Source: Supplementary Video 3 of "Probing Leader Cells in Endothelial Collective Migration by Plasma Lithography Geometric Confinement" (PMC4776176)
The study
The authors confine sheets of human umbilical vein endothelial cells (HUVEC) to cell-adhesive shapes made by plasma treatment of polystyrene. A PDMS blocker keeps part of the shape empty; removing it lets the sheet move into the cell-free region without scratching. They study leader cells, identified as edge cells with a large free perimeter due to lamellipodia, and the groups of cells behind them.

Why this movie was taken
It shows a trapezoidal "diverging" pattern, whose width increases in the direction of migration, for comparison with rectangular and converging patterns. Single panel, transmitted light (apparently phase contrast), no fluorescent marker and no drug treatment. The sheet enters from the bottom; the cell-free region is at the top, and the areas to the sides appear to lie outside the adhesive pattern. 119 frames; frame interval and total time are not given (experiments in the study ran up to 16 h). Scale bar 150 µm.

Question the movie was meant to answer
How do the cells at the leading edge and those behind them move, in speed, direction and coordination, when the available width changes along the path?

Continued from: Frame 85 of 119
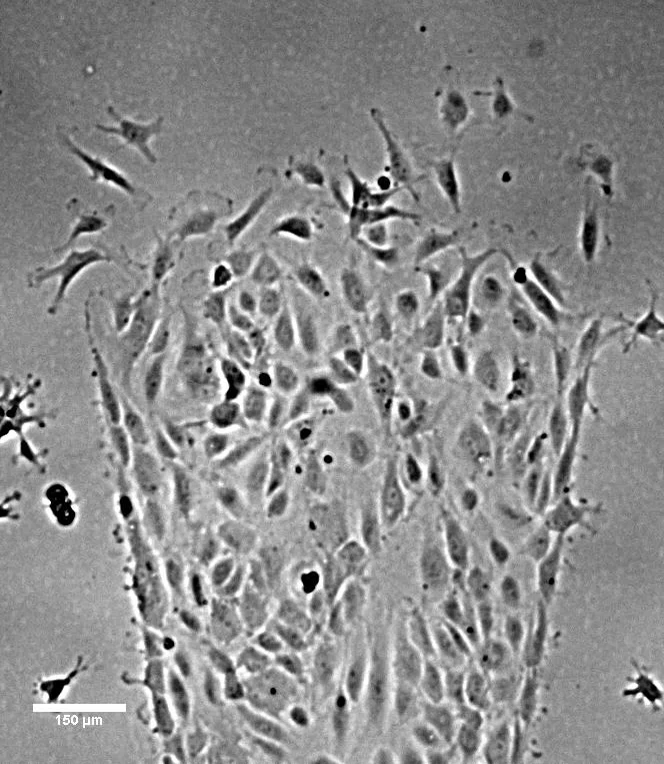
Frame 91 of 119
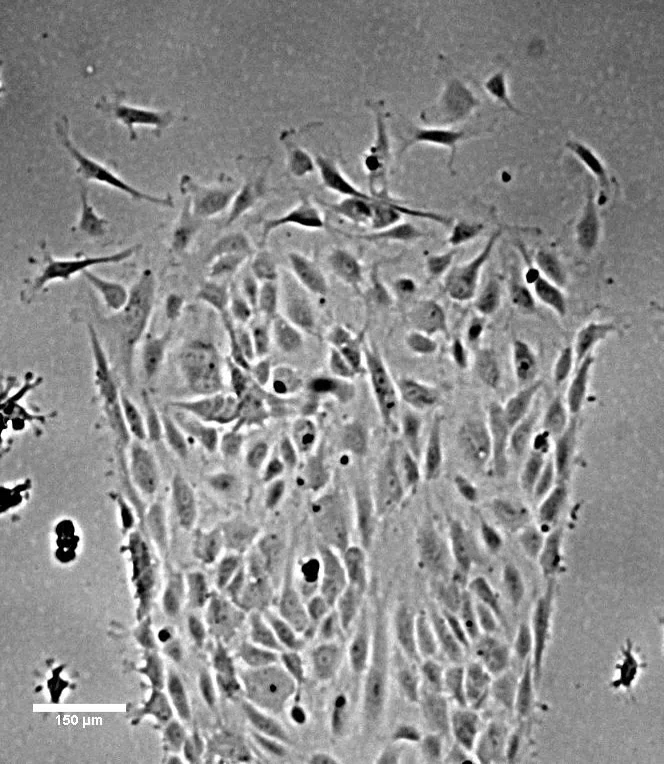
The front is still inching forward, but its cells increasingly align along the widening edge, so much of their effort now holds width rather than gaining distance. On the right, a spindle cell moved about 75 µm toward the scout pair, then swung across the channel; the pair gained only about 15 to 25 µm as one cell flattened. The crossed mid-front cluster resolved into a long oblique cell, probably stretched between opposing pulls. Left-front cells gained roughly 15 to 40 µm. At the left corner, an edge cell turned sideways while one behind moved forward to meet it, suggesting recruitment into the gap.

Central followers advanced about 10 to 35 µm. The left follower that had rounded flattened again within a frame or two as a single cell, so it had briefly lost adhesion rather than divided. Behind the left shoulder, two contracted cells respread into wedge and star shapes around a common point, probably redistributing tension.

The right flank straightened as a protruding cell contracted and flattened, while an outside cell near the corner left view. The rounded body at the left flank elongated, so it was probably a living cell; whether it was the shed cell remains uncertain.

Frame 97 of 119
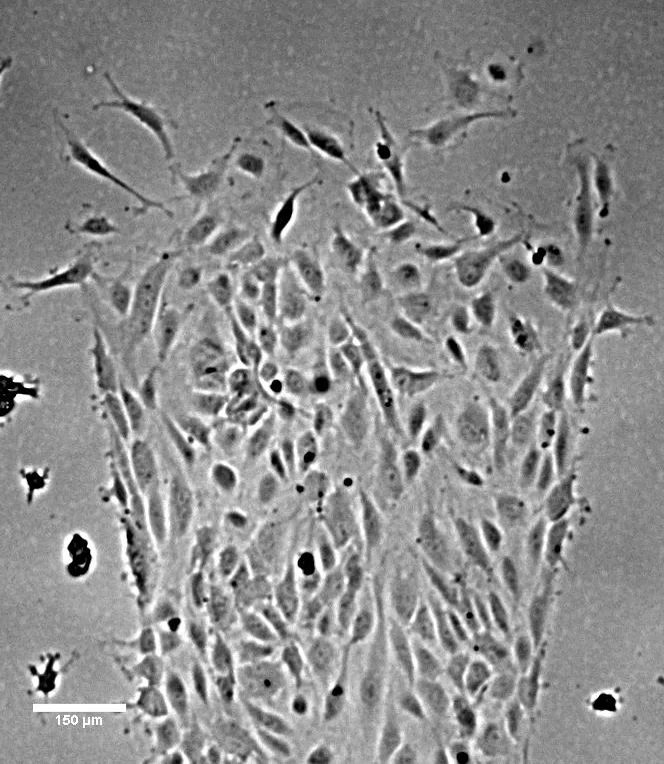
The front's opposing pulls are partly resolving into forward movement, as several edge cells that lay across the channel swing back toward free space. The long oblique mid-front cell shortened and moved roughly 50 to 60 µm forward, drawing into line behind a neighbour that gained about as much; probably its rear adhesions or contacts gave way. A dark cell behind them also turned forward. The scout gained only about 20 µm and became compact, while the spindle cell behind it spread forward and outward.

At the right corner, the rear cell advanced about 40 µm as its neighbour slipped back, leaving them side by side. Below, an edge cell now reaches outside the right flank, so confinement is leaking there again.

Central followers gained mostly 10 to 25 µm. Behind the left shoulder, the wedge and star cells recontracted into a tight knot, supporting recurring tension; nearby, a flat follower condensed, either entering mitosis or loosening. The rounded body at the left flank kept stretching along the boundary, strengthening the view that it is alive.

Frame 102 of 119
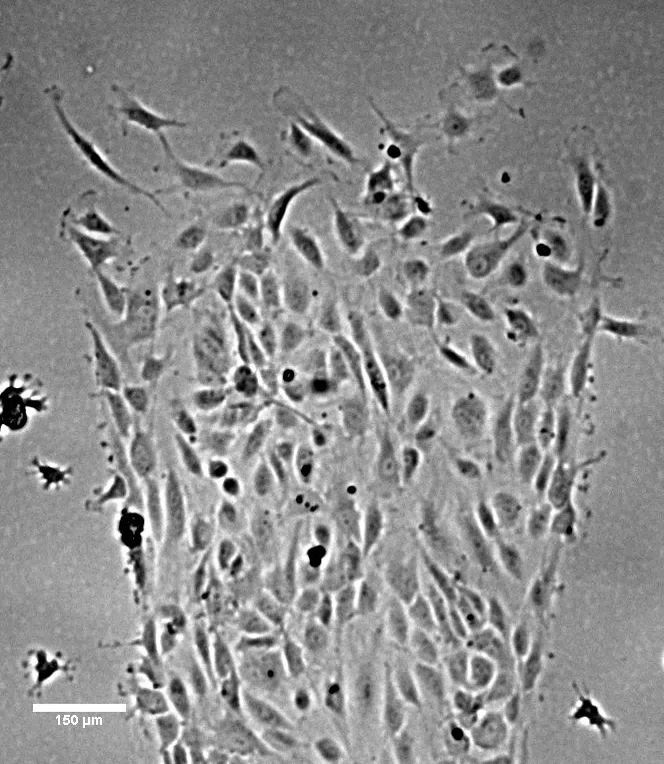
The front gains little net ground because its cells are rearranging around one another, while a division adds a cell to the follower region. The flat follower that had condensed behind the left shoulder was in mitosis: a bar, probably the metaphase plate, crossed it before it split into two round daughters, lying obliquely along the channel.

At the left corner, the cell stretched outward rounded up, fanned out and turned forward, moving roughly 50 µm to its neighbour while the cell behind elongated after it. Probably its outer adhesions failed and a new lamella formed where free space remained. At mid-front, the rear of two aligned cells pushed a lamella past the first, so leadership is exchanged within a unit. The scout slid outward as its follower closed in beside it, and the spindle cell behind lost its long shape. The right-corner pair traded places again.

Central followers gained only about 10 to 20 µm. Flank cells reach outside on both sides, and an outside clump moved to the left flank, by drift or crawling.

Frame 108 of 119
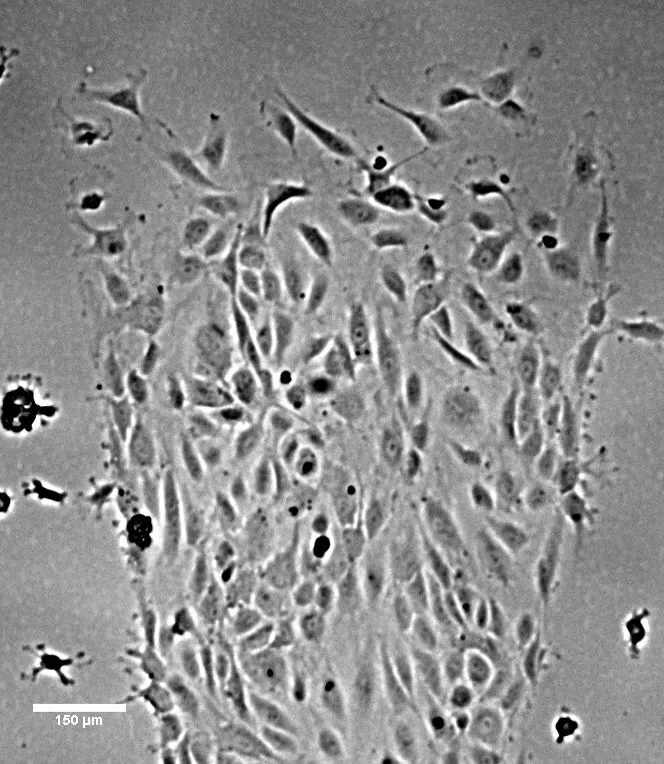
The front still gains unevenly, because contraction now breaks up units about as often as protrusion advances them. Ahead of the left corner, the long spindle cell, one of those settled from outside, had run a tail to the sheet's edge; the tail let go as the cell shortened and abruptly rounded up. A sheet cell at the corner behind it rounded too, both still fringed by thin lamellae; adhesions or contacts probably gave way, though early mitosis is possible. The other settled cell spread two arms and moved about 40 µm forward and outward. Right of mid-front, the forked cell released its tail from the cluster and moved roughly 40 µm ahead, leaving that cluster compact and turned across the channel.

In the scout group, the rear cell gained about 45 µm while the scout slipped back about 50 µm, so leadership changes hands again. The right-corner pair pulled apart, the rear cell stretching backward along the flank.

Central followers mostly gained 10 to 35 µm, but one elongated cell slid steadily about 55 µm forward past its neighbour, so followers do not move as one block. The new daughters flattened at once, and a right-flank cell stretched farther outside the pattern.

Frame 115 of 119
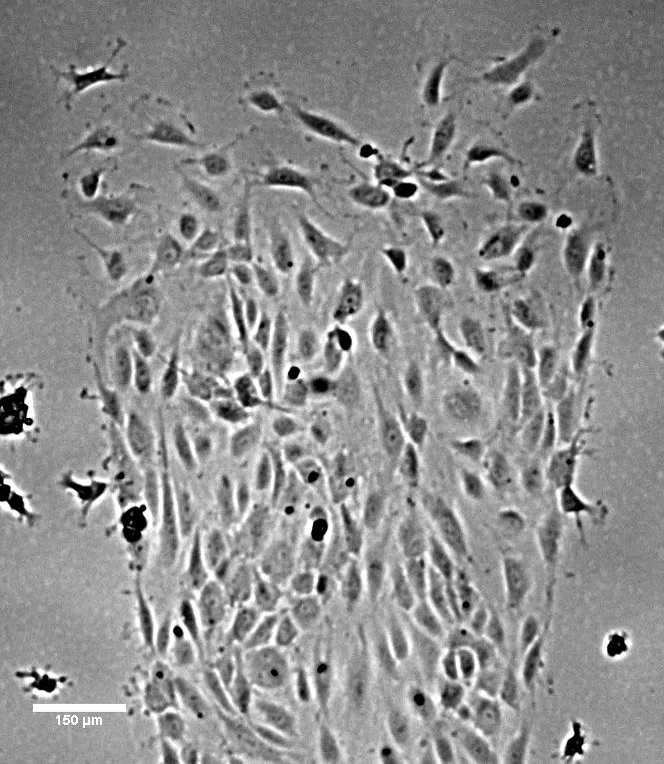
The front still moves forward by trading leaders, and much of what it gains goes sideways or is given back. Ahead of the left corner the foremost settled cell spread into a star and moved about 50 µm, more outward than forward, while a sheet cell behind fanned a lamella and advanced roughly 60 µm past a cell that slipped back. The forked cell right of mid-front withdrew its long process, fanned briefly, then narrowed and fell back about 20 µm toward the cluster, probably because trailing adhesions or contacts outpulled its new protrusion. The scout group gained 25 to 30 µm but is splaying apart.

Several central followers advanced 35 to 50 µm, others barely moved. One slim follower contracted against a broader neighbour into a dark body without splitting; death, detachment or a passing contraction could each explain it.

The right-flank cell stretched outside rounded up abruptly near the view's margin, leaving the flank straighter; its link probably failed. On the left, an outside cell elongated and reached the flank. Neither rounded left-corner cell divided: one has respread and the other is regaining a lamella, arguing against early mitosis.

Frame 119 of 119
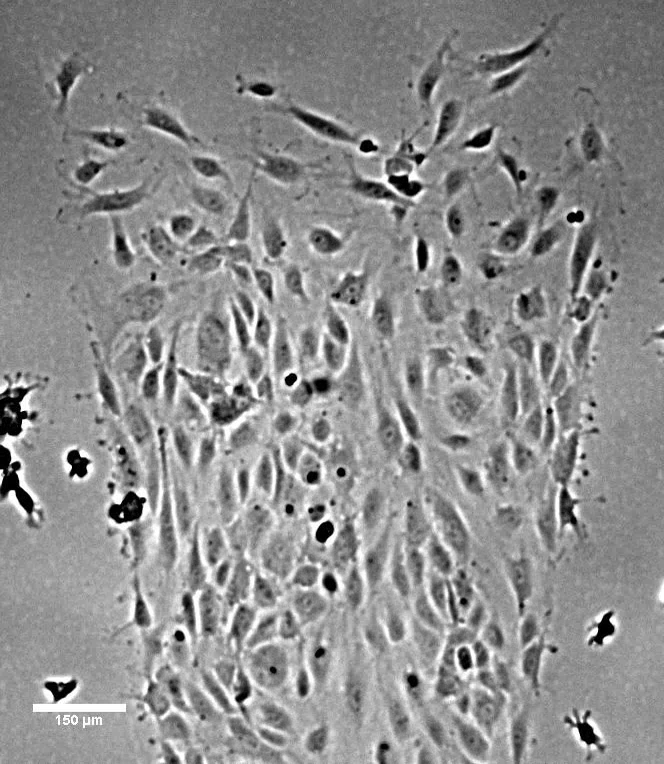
The sheet ends the movie as a strained crowd rather than a block behind one leader: edge cells are spaced apart while followers further back remain packed and mostly channel-aligned. Much of the widening space was probably filled by stretching and thinning the sheet, since its few visible divisions add little.

Ahead of the left corner, the star-shaped settled cell shortened into a spindle and slid about 40 µm outward. In the scout group, two cells lengthened side by side, gaining about 15 to 25 µm, and a cell behind gained about 25 µm. A compact cell below the mid-front cluster moved about 45 µm sideways, while most deep followers gained under 15 µm. Behind the left shoulder, the knot tightened again.

Contacts outside failed: the cell touching the left flank let go and rounded, and a right-flank cell pulled in its outward processes.

The contracted follower flattened again just after the last note, beside the neighbour it had lain against, so it was most likely a living cell that briefly lost its spread, neither dead nor dividing.

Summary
This endothelial sheet moves as edge cells build lamellipodia into free space, adhere and contract, while followers crawl and are probably pulled through cell-cell junctions. Times are frame numbers, because the frame interval is not given. Up to about frame 29, candidate leaders competed: processes extended and failed, and followers barely moved. By frame 36 a three-cell column led at mid-front behind a solitary scout on the right, and a sparse zone opened behind it. The column stalled near frame 56, when its leader's lamella pulled two ways, and by frame 63 the scout, now with followers, carried the advance. At frames 69 to 74 the front fanned sideways and stopped. Central followers closed up at frame 79. From frame 85 the front crept on across its width, with cells trading places and often slipping back. It ended roughly 400 µm ahead, with spaced edge cells and packed, mostly channel-aligned followers. Clear divisions in the sheet completed at frames 43, 71 and 102. They were too few to fill the new area, so thinning and supply from behind probably did most of that. Not every front cell came from the sheet: a drifting clump settled ahead of its left side at frames 28 to 38, one of its cells probably divided at frame 56, and its cells became the foremost ones at the left corner.

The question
Partly answered. Edge cells moved faster and less directly than followers: from frame to frame, cells within about 100 µm of the edge moved about twice as far as cells more than 500 µm back (medians near 4.7 and 2.4 µm per frame). Steps lay nearer the channel axis than across it in only about 54% of cases at the edge, little better than chance, but in about 74% deep in the sheet. Backward steps made up about a quarter in both places. By frame 69 the foremost cells were roughly 350 µm beyond the starting front, while a tracked interior spindle cell had moved about 120 µm. Coordination was local and temporary: small units moved together (frames 36, 63), then split or exchanged leaders (69, 102, 108), and the front ended dispersed (119). This could reflect a widening path diluting contacts and dividing pull, but the study's companion movies of a converging and a straight-sided pattern also end with spaced, loosely connected edge cells, so dispersal alone is not a mark of widening. The movie does not give speeds in real time or measure forces.

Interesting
First, cells behind the left shoulder repeatedly tightened into a dark knot and relaxed (frames 69, 74, 91, 97, 119). This could be a contractile hub that holds that shoulder back. The recurrence is fairly certain, but the cause is not; crowding or dying cells could contribute. Traction force microscopy with a myosin reporter, then local myosin inhibition, would test it.

Second, several cells rounded and respread without dividing, at the edge (frames 16 to 22, 29 to 36, 56 to 60, 108 to 115) and inside the sheet (84 to 86, 110 to 116). Reversible adhesion failure could be what ends a turn at leading. I am confident of the rounding, less so of that role. Live paxillin imaging with a cell-cycle reporter would separate it from mitosis.

Third, daughters lay along the channel at frame 43, across it at 71 and obliquely at 102. Division axes might follow local stretch, but three events cannot show this. Many divisions should be mapped against measured strain in the three channel shapes.

